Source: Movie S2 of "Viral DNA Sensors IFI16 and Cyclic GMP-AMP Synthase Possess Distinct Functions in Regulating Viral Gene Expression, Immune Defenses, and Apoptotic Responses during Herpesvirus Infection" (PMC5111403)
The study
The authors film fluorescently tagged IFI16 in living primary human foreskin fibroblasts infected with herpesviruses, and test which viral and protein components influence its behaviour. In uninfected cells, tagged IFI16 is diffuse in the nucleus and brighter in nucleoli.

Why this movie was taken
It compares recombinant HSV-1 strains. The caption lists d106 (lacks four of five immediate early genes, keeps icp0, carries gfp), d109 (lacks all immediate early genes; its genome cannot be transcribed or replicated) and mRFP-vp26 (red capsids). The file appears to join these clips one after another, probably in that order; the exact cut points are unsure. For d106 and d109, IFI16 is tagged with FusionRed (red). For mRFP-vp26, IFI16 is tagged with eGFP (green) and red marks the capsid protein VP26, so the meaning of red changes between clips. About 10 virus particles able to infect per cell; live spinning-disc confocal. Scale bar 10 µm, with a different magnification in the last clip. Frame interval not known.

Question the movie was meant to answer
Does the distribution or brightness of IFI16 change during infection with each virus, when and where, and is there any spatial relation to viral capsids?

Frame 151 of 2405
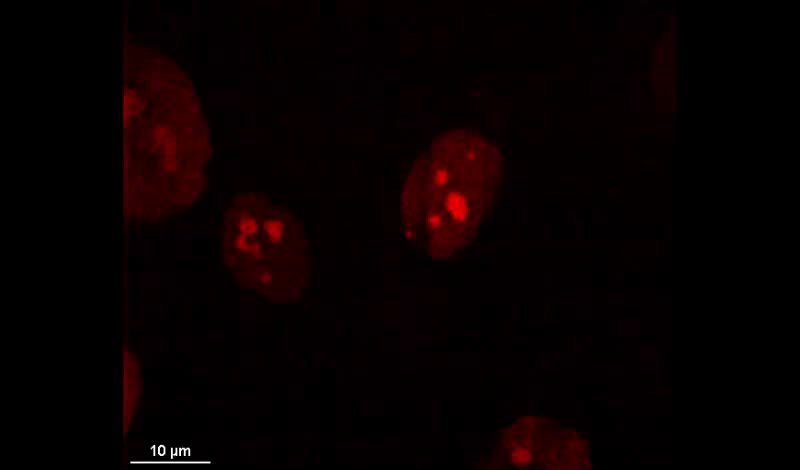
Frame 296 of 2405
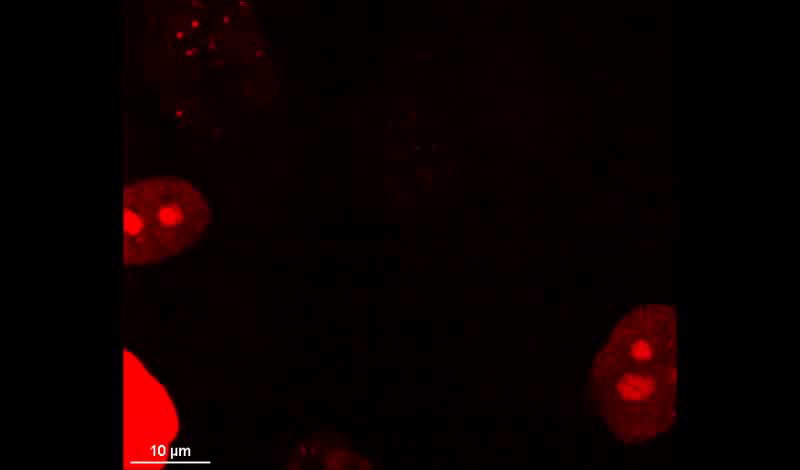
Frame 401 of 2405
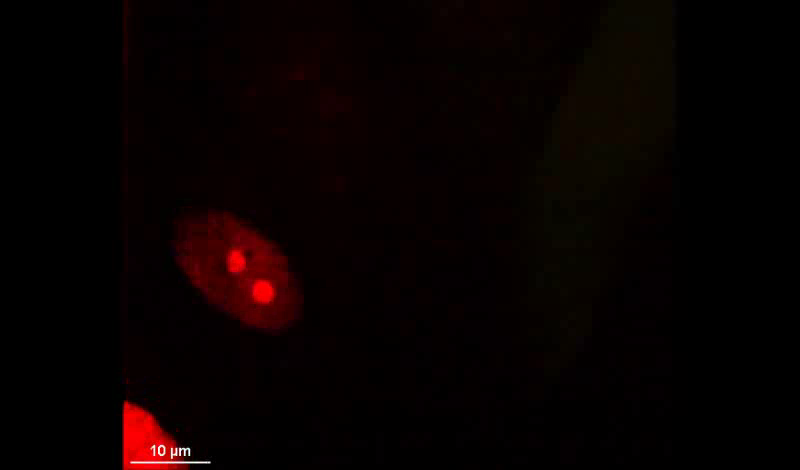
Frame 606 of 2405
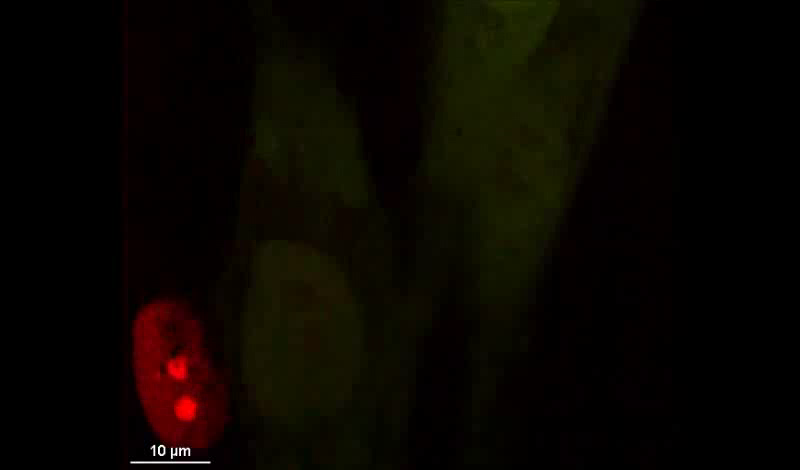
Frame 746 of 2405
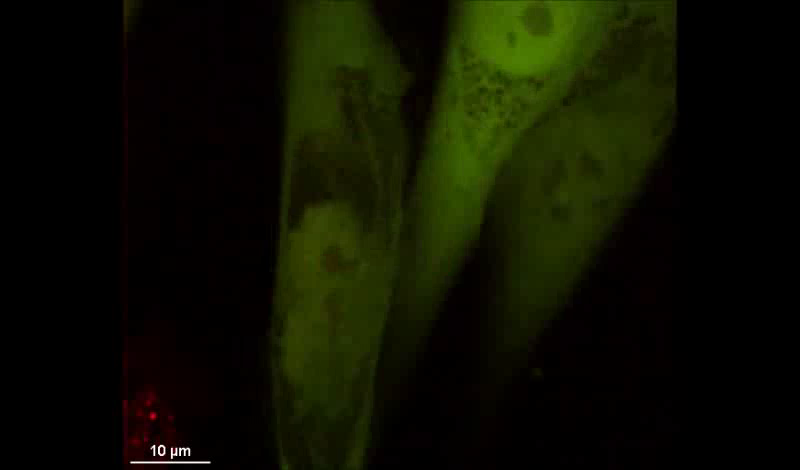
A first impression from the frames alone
IFI16 loss is switch-like, and its start differs by about nine hours between cells of one culture. Seen: one nucleus goes through foci and collapse at about 1 h by the title timing. Another stays in the resting pattern until roughly 10 h, then runs the same sequence (rim foci, loss of nucleoplasmic and nucleolar pools, foci last) at broadly similar speed. Known: d106 lacks essential immediate early genes, so progeny virus spreading from neighbours is not expected. Inference: the delay probably lies inside the cell, either a genome that arrived or uncoated late or one held silent for hours before ICP0 crossed a threshold. The late event may be the escape of a repressed genome, with IFI16 collapse as its live readout.

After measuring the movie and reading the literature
One of five nuclei lost IFI16 hours late
In one film of cells given a herpesvirus that should not spread, four of the five nuclei seen to lose the sensor protein IFI16 did so about 1.6 to 3.3 hours after infection, and one did so only at about 10 to 12 hours and more slowly; why it was late cannot be seen.

IFI16 is a nuclear sensor of viral DNA that herpes simplex virus removes with the help of ICP0. The d106 virus keeps ICP0 but should not make progeny, so a late response is worth a second look.

The delay is real but single. Five nuclei in this clip are seen to lose IFI16: four at about 1.6 to 3.3 hours and one, 1 of 5, at 697 minutes on a scale taken from Fig. S2, or about 10.2 hours by the title card. Four more nuclei left the field still loaded, the last at about 5.5 hours, so how common late loss is cannot be told. Bleaching is excluded by d109 and mock nuclei, and sharp foci during fading argue against focus loss.

The claim of similar speed fails for the late nucleus: its nucleoplasm clears about half as fast, and foci gone within 18 minutes in three early nuclei last over an hour. It is cropped by the image edge and its first hour is unseen.

The cause is untested. There is no marker of genome arrival or of ICP0. In d109, brief rim foci keep appearing in one nucleus to 8.6 hours and in another at 8.8, and the paper reads such foci as genomes arriving; late arrival is therefore my best bet, at 40%. But the late nucleus shows no convincing rim focus before its wave, and its single candidate is six hours earlier, which fits a silent genome better. The d109 nuclei also show none after 8.8 hours, and elsewhere synchronising genome entry did not synchronise expression. A third account is slow ICP0 build-up: Fig. 6A shows that in bulk, d106 leaves much IFI16 in place at 4 to 8 hours and removes most only by 24. On that blot, late loss looks ordinary for this virus. Brightness ranks with delay in the four timed nuclei, but a dim nucleus speaks against it.

The paper shows the three-step sequence in one early d106 nucleus and the slow bulk loss, but not the late nucleus; its 'consistent' timing was said of another strain. The nearest known result is a fibroblast study with onset at 1 to 4 hours and later peaks at 8 and 11 hours, ascribed to secondary infection. What remains new is one late event with a virus that should not spread. Labelled genomes, tagged ICP0 and neutralising leftover virus would decide. A true, single observation of a known kind of asynchrony.

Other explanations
1. Early genome, silent for hours, then released (about 27%). For: one weak rim focus in D at 5.1 h, and no scored rim focus just before its wave; repressed genomes in fibroblasts are known (abstract, PMC1310514). Against: one sampled frame, no genome label; the d109 clip shows arrivals can be late.

2. Slow build-up of ICP0 against high IFI16 (about 22%). For: Fig. 6A shows endogenous IFI16 still abundant at 2 and 4 h and not lost at 8 h of d106 infection, mostly lost at 24 h, with ICP0 rising slowly, whereas WT removes it by 4 h: slow loss is normal for d106 in bulk. In the movie, brightness ranks with delay (A about 40; B and C about 55-60; D about 80-90; saturated nucleus intact to about 5.5 h). Against: four timed nuclei, single plane, saturation; D had fallen to about 50-65 by 5-8 h; a dim nucleus (about 36) was still loaded when it left at about 2.8 h; Fig. 7E shows IFI16 knockout changes RF titre but not WT titre.

3. Spread from neighbours or rare revertant virus (about 3%). Against: d106 was grown in complementing cells. Not excluded.

4. Death, focus, bleaching or cropping (about 6%). Against: sharp foci, stable d109 and mock nuclei; PARP cleavage with d106 seen at 24 h, not at 2-8 h. For: foci contract to a small cluster at the end, unexplained; no blot between 8 and 24 h.

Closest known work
Nearest: PMC6570482 (opened, passages). HSV-1 ICP4-YFP in primary human fibroblasts, 970 cells: onset mostly 1-4 h, almost none at 4-6 h, then peaks at 8 and 11 h, called probably secondary infection. Same: early cluster plus late events, fibroblasts. Left as new here: one late event (n = 1) with a virus that should not make progeny, read out by IFI16 loss.

PMC5671993 (opened, passages): onset varies by more than 3 h; synchronising nuclear entry did not improve synchrony, which speaks against arrival time as the main cause of ordinary spread. No IFI16.

PMC5676043 (opened, passages): reporter lag 5 ± 1.7 h; ICP0-dependent loss of SUMO2 and RPAP3 live in single cells. Other proteins.

PMC6650555 (opened, passages): IFI16 oligomerisation and ICP0-driven degradation; no per-cell onset times in those passages. Its reference list includes a 2013 paper titled as finding ICP0 neither sufficient nor necessary for IFI16 degradation (title only).

PMC1310514, PMC2884978 (abstracts only): quiescent genomes and ICP0 de-repression.

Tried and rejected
Rim-focus history of D with a matched noise check: in 56 full-view frames one candidate of 0.6 or more (frame 391); in 25 frames of the right nucleus none; in C two genuine ones (1.0-1.1) but two others missed. Neither early nor late arrival can be called. The edge candidates at 631-636 are withdrawn. Bleaching: rejected. Simple focus loss: unlikely. GFP as infection marker for D: none clear and uninformative, since the first green in the field comes at about 253 min (frame 346), at least about 2.5 h after the first collapse if it is the same cell (not tracked), while D is followed about 1.9 h. IFI16 level against delay: four timed nuclei, with a dim nucleus against it; not a result. Segmentation of vp26 title frames returned letters and is ignored.

